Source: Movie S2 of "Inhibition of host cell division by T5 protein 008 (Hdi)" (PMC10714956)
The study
The authors express T5 gene 008 (hdi) from a plasmid in Escherichia coli, or infect the bacteria with T5 phage, and examine what the gene's product does to the host. FtsZ is a bacterial cell division protein that assembles into a ring (Z-ring) at the division site.

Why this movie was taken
It is the hdi-expressing sample with wild-type FtsZ, to be compared with an empty-vector control (Movie S1) and with bacteria carrying a variant FtsZ (Movies S3 and S4). E. coli K-12 cells make functional FtsZ tagged with mNeon (green) and carry pBAD33-hdi, in which arabinose switches on hdi. Grey is the transmitted-light image of the cells. They grow on an LB-agarose pad with L-arabinose (0.1% in the methods, 0.01% in the figure legend). Single panel, 100x objective, one image per minute for 60 min; time 0 is induction according to the figure legend. The printed clock reads 00:00 in both first and last frames, probably because it rolls over at 60 min. Scale bar 5 µm in the matching figure; not stated separately for the movie.

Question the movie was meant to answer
Does expressing hdi affect the FtsZ signal, or the growth and division of the cells, and if so, when?

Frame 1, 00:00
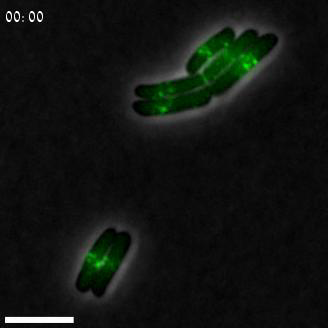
These *E. coli* cells are growing rods that normally lengthen, copy and separate their chromosomes, then divide near the middle. FtsZ, a tubulin-like GTPase, polymerises into short filaments tethered to the inner membrane by FtsA and ZipA. Known work shows that the filaments treadmill, exchange subunits with the cytoplasm within seconds and guide septal wall synthesis, while the Min system and nucleoid occlusion keep them off the poles and chromosomes. The FtsZ-mNeon signal therefore reports both free and assembled FtsZ. Arabinose will now induce the T5 gene hdi, testing whether its product alters FtsZ assembly, and through it division, or affects growth itself.

At the start the division machinery looks assembled in most cells. FtsZ is concentrated in bands or paired spots across the cell's interior, as expected for a ring seen from the side, above a diffuse cytoplasmic pool; the poles are dim. The two paired cells in the smaller group carry it near midcell, whereas some cells in the larger cluster have patchier spots, perhaps rings still forming. In the cluster, short rods about 5-6 µm long (if the bar is 5 µm) also lie end to end. The outer two meet at a sharp notch and each carries its own FtsZ away from it, so they are probably sisters whose division was finished or nearly so. Little Hdi should have accumulated yet, so this probably approximates the pre-effect state.

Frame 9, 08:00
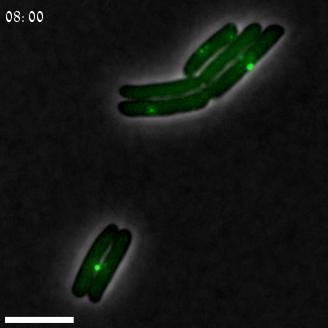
FtsZ is losing its ring organisation while the cells keep growing. Bands and paired spots persist for the first minute or so, break up by about 3-5 min, and by 8 min leave single compact foci or only diffuse cytoplasmic FtsZ. In the smaller group the midcell band has shrunk to one spot where the two cells touch; one long cell in the cluster has lost its localised signal, while its outer neighbour keeps a bright spot at the cell edge. The rods visibly lengthen without clear new constriction, so envelope synthesis continues.

Because FtsZ subunits turn over within seconds, a factor that blocks reassembly could dismantle rings this quickly. Early Hdi is a plausible cause, and the foci are probably clumped filament remnants. Bleaching could dim FtsZ-mNeon but would not condense bands into spots; focus drift may contribute to flicker, and attribution needs the empty-vector control. The patchy spots I called forming rings did not mature, so some may already have been coming apart.

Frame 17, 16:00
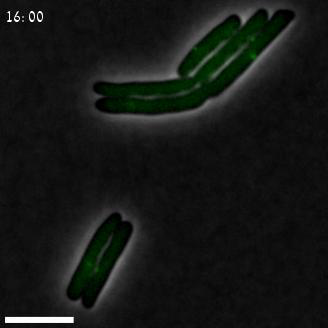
The cells are losing the last of their assembled FtsZ and rebuilding no ring, while growth carries on. The compact foci hold until about 11 min, then fade over several minutes. By 16 min the bright spot at the outer cell's edge is a weak speck, the spot in its end-to-end neighbour is almost gone, and the touching pair keeps only two faint points. This gradual loss in place supports the view that the foci were filament remnants rather than new division sites. It is slow beside the seconds-scale turnover of normal rings, so the remnants are probably less dynamic, or Hdi is still accumulating.

Bleaching and dilution by growth may explain why the diffuse FtsZ pool does not brighten, but the foci fade more than the cytoplasm, suggesting real disassembly. The rods lengthen by roughly a fifth to a quarter, smoothly and without visible new constriction, so biosynthesis and side-wall growth appear intact: the defect looks division-specific, pending the control.

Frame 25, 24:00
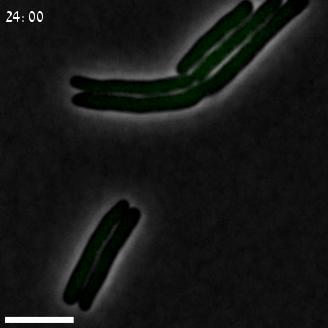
The cells now have no visible FtsZ assemblies and are becoming filaments. The last faint specks in the touching pair and the cluster disappear within about 1-3 min after 16:00, and no band or stable focus replaces them. Both touching cells and the short cell of the cluster lengthen by roughly another fifth at near-constant width, without new constrictions. This would give a length doubling time of about half an hour, so metabolism, translation and side-wall synthesis are probably still running well. The cells have room for new rings as they lengthen, so the block now appears to cover new assembly as well as existing rings.

The diffuse FtsZ signal also dims, with some flicker. It fades at least as fast in the empty-vector control, so Hdi need not cause it; bleaching, with dilution by growth, is the likeliest reason. In those control cells bright midcell rings remain and division continues at the same age, so the missing rings here are a real loss of assembly and not a product of the dimming. Very weak assemblies could still be missed, but the continued lack of constriction supports a real division block.

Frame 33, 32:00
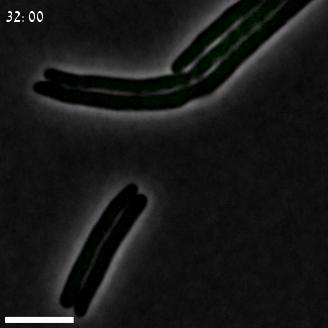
The cells keep elongating as undivided filaments, and the division block holds. Both cells of the touching pair lengthen by about another fifth in 8 min, about the same rate as before, and now reach roughly 10 µm if the bar is 5 µm. They stay near-constant in width and form no new constriction. Steady growth this long after the rings vanished argues against general toxicity: losing FtsZ assembly has not visibly limited ATP supply, protein synthesis or MreB-guided side-wall insertion. In the cluster, the free ends also push outward and one slides past its neighbour. The notch where the two end-to-end outer cells meet stays about 0.15 µm deep, so any unfinished septum there is probably not progressing.

No FtsZ band or lasting focus returns. The remaining FtsZ-mNeon is diffuse, faint in the cluster and near background in the pair; its brief dips and recoveries are flicker. In the empty-vector control the diffuse signal is just as faint by now, yet rings stand out clearly. A ring of normal strength should therefore be visible here, and its absence, together with the lack of constriction, shows that no working ring has re-formed.

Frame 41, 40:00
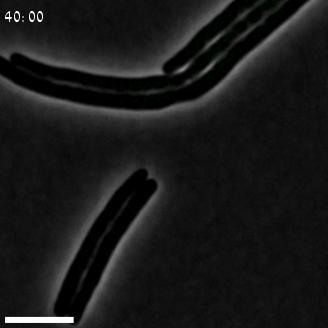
The filaments keep growing exponentially without dividing. Both cells of the touching pair lengthen by another fifth, to about 12 µm if the bar is 5 µm, so each gains about 2 µm in 8 min, more per minute than when it was shorter. That is expected if each added stretch of cell brings its own ribosomes and wall-building complexes. At a doubling time near 30 min, normally dividing cells would probably each have divided at least once by now, as cells in the empty-vector control visibly do. Poles stay smooth and rounded, with no sign of lysis, so side-wall synthesis still matches the growing contents.

In the cluster, the long filaments push outward and one tip leaves the field. The shallow notch between the end-to-end outer cells moves along with the growing filament without deepening, again suggesting no active septum there.

FtsZ-mNeon is now almost at background, with faint patchiness in the cluster too weak to call assemblies. The control's diffuse signal has gone too, but its rings remain easy to see, so full rings would have shown here. Only sparse FtsZ polymers could be escaping detection, and none is producing constriction.

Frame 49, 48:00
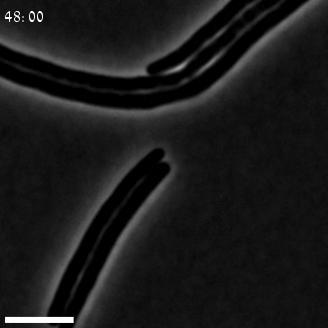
The division block persists and the cells keep investing in length. The fully traceable member of the touching pair grows by about another fifth, to at least 14 µm if the bar is 5 µm, while its partner's far end leaves the field. With no slowing since the rings vanished, side-wall synthesis and the metabolism feeding it probably remain intact. The pair also bows slightly more as it lengthens, probably because contact with the pad and neighbour resists sliding.

In the cluster, the shorter cell's pole advances along its neighbour and another tip leaves the field. The notch between the two end-to-end outer cells smooths out, from roughly 0.3 µm deep at the start to about 0.05 µm. Each of these cells began with its own FtsZ, so the notch probably marks their last division; whether that septum ever closed cannot be seen, but nothing has cut it deeper since.

The diffuse FtsZ-mNeon is now indistinguishable from background. Control rings still stand out at this time, so the cells here lack normal rings, although free FtsZ and sparse polymers can no longer be read. DNA damage can also cause filamentation, through the FtsZ inhibitor SulA; nothing here excludes that, although ring loss within minutes fits more direct interference by Hdi.

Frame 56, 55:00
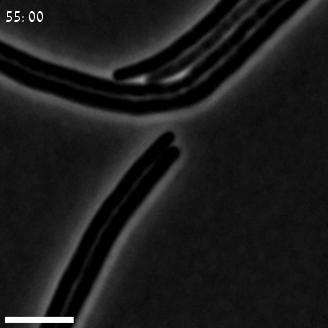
The division block still holds, and growth of the undivided filaments is now rearranging the cluster. From about 50:00 a filament tip from outside the field wedges between the short cell and its neighbour, advancing roughly 9 µm in 5 min if the bar is 5 µm. That is too fast for elongation near the tip alone: probably growth along a much longer, partly unseen filament, or pushing by other cells, drives it through the gap. Its paler, mottled body is probably at a different focal height, although an altered envelope cannot be excluded. As its origin is unseen, this new tip is not evidence of division.

The short cell's free pole also slides over 2 µm along its neighbour. Both pair cells now run out of the field, leaving about 16 µm visible without constriction, so wall synthesis evidently continues although their growth rate can no longer be measured. FtsZ-mNeon remains at background, with no detectable ring recovery.

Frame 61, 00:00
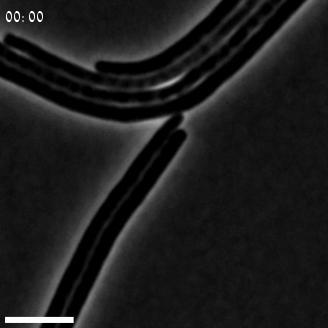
At 60 min (the clock has rolled over), the cells are still filaments growing without division. The touching pair's free poles advance over 1 µm, one reaching the cluster, and about 18 µm of each cell is visible without constriction if the bar is 5 µm. FtsZ-mNeon stays at background, at a time when thin rings are still visible in the empty-vector control.

The invading tip slides steadily past the short cell, about 11 µm in 5 min. At a 30-min doubling time, one filament would need roughly 90 µm of growing length to drive this, so I now favour collective pushing by unseen cells over my long-filament idea. The crowded filaments bow outward under the load. The invader's tip darkens once clear of its neighbours, while mottling appears in another packed cell, so its paleness was probably optical rather than an envelope defect.

Overall, rings are lost within minutes, before any visible growth defect, and division does not recover. This fits Hdi acting on FtsZ assembly. The companion movies agree: empty-vector cells keep their rings and divide, and cells with the F268V variant of FtsZ keep rings and divide even under hdi induction.

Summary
*E. coli* divides when treadmilling FtsZ filaments, anchored to the inner membrane, form a midcell ring that guides septal wall synthesis. Side-wall synthesis lengthens the rod separately, so division can stop while growth continues. At 0 min, most cells carry FtsZ-mNeon bands or paired spots, some already patchy. The bands break up by about 3–5 min, leaving compact foci by 8 min. These foci fade from about 11 min, and the last specks disappear by about 17–19 min. No ring visibly re-forms, and the diffuse FtsZ-mNeon falls to background by 48 min.

The cells nevertheless keep elongating at near-constant width. The left cell of the touching pair grows from about 5 µm to 7 (16 min), 10 (32 min) and over 14 µm (48 min), if the bar is 5 µm, doubling roughly every half hour. No traceable cell forms a new constriction, divides or lyses, and the notch between two end-to-end cells smooths out instead of deepening. From 50 min, crowded filaments bend and slide past one another, probably under collective pushing.

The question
FtsZ organisation and division are both affected under hdi induction, while growth is not visibly impaired. Rings are lost by 3–8 min (compare 00:00 with 08:00), and assembled FtsZ is nearly gone at 16:00. The 32:00, 48:00 and final frames show long filaments without constrictions.

This movie alone gives the sequence, not the cause. The companion movies supply the comparison: empty-vector cells keep midcell rings and divide through 60 min, so imaging and arabinose do not explain the loss, and cells with FtsZ F268V keep rings and divide despite hdi. Together they support Hdi acting through FtsZ, although they do not show direct binding. Control rings stay visible after the diffuse signal has gone, so full rings would have been seen here; sparse assemblies cannot be excluded after about 40 min. Growth of the pair cannot be measured after about 50 min.

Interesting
1. Rings condense into foci that outlast them by several minutes. FtsZ filaments may clump, or lose membrane anchoring, before dissolving. Phage λ Kil likewise removes rings within 5 min and leaves patchy FtsZ or foci in filaments that grow at a normal rate (PMC3961180). The sequence is fairly certain; the mechanism is a guess. Photobleaching recovery of the foci, with FtsA or ZipA labelled too, would test it.

2. All visible cells lose their rings within minutes, although in wild-type *E. coli* the median delay before arabinose switches on its promoter is about 4 min at 0.5% and near an hour at 0.01%; constitutive uptake removes the delay (PMC3935871). Very little Hdi may suffice, uptake may be constitutive in this strain, or induction or leaky expression may have preceded imaging. Moderately sure of the uniformity, unsure of the cause. Adding arabinose by microfluidics with a co-expressed reporter would tell.

3. Diffuse FtsZ-mNeon falls further than a doubling in length alone would explain by 32 min, but it falls at least as fast in the control. Bleaching, exaggerated by a display cut-off, is therefore likelier than Hdi-driven FtsZ degradation. Fairly confident; unscaled intensities, sparser exposure and FtsZ immunoblots would test it.

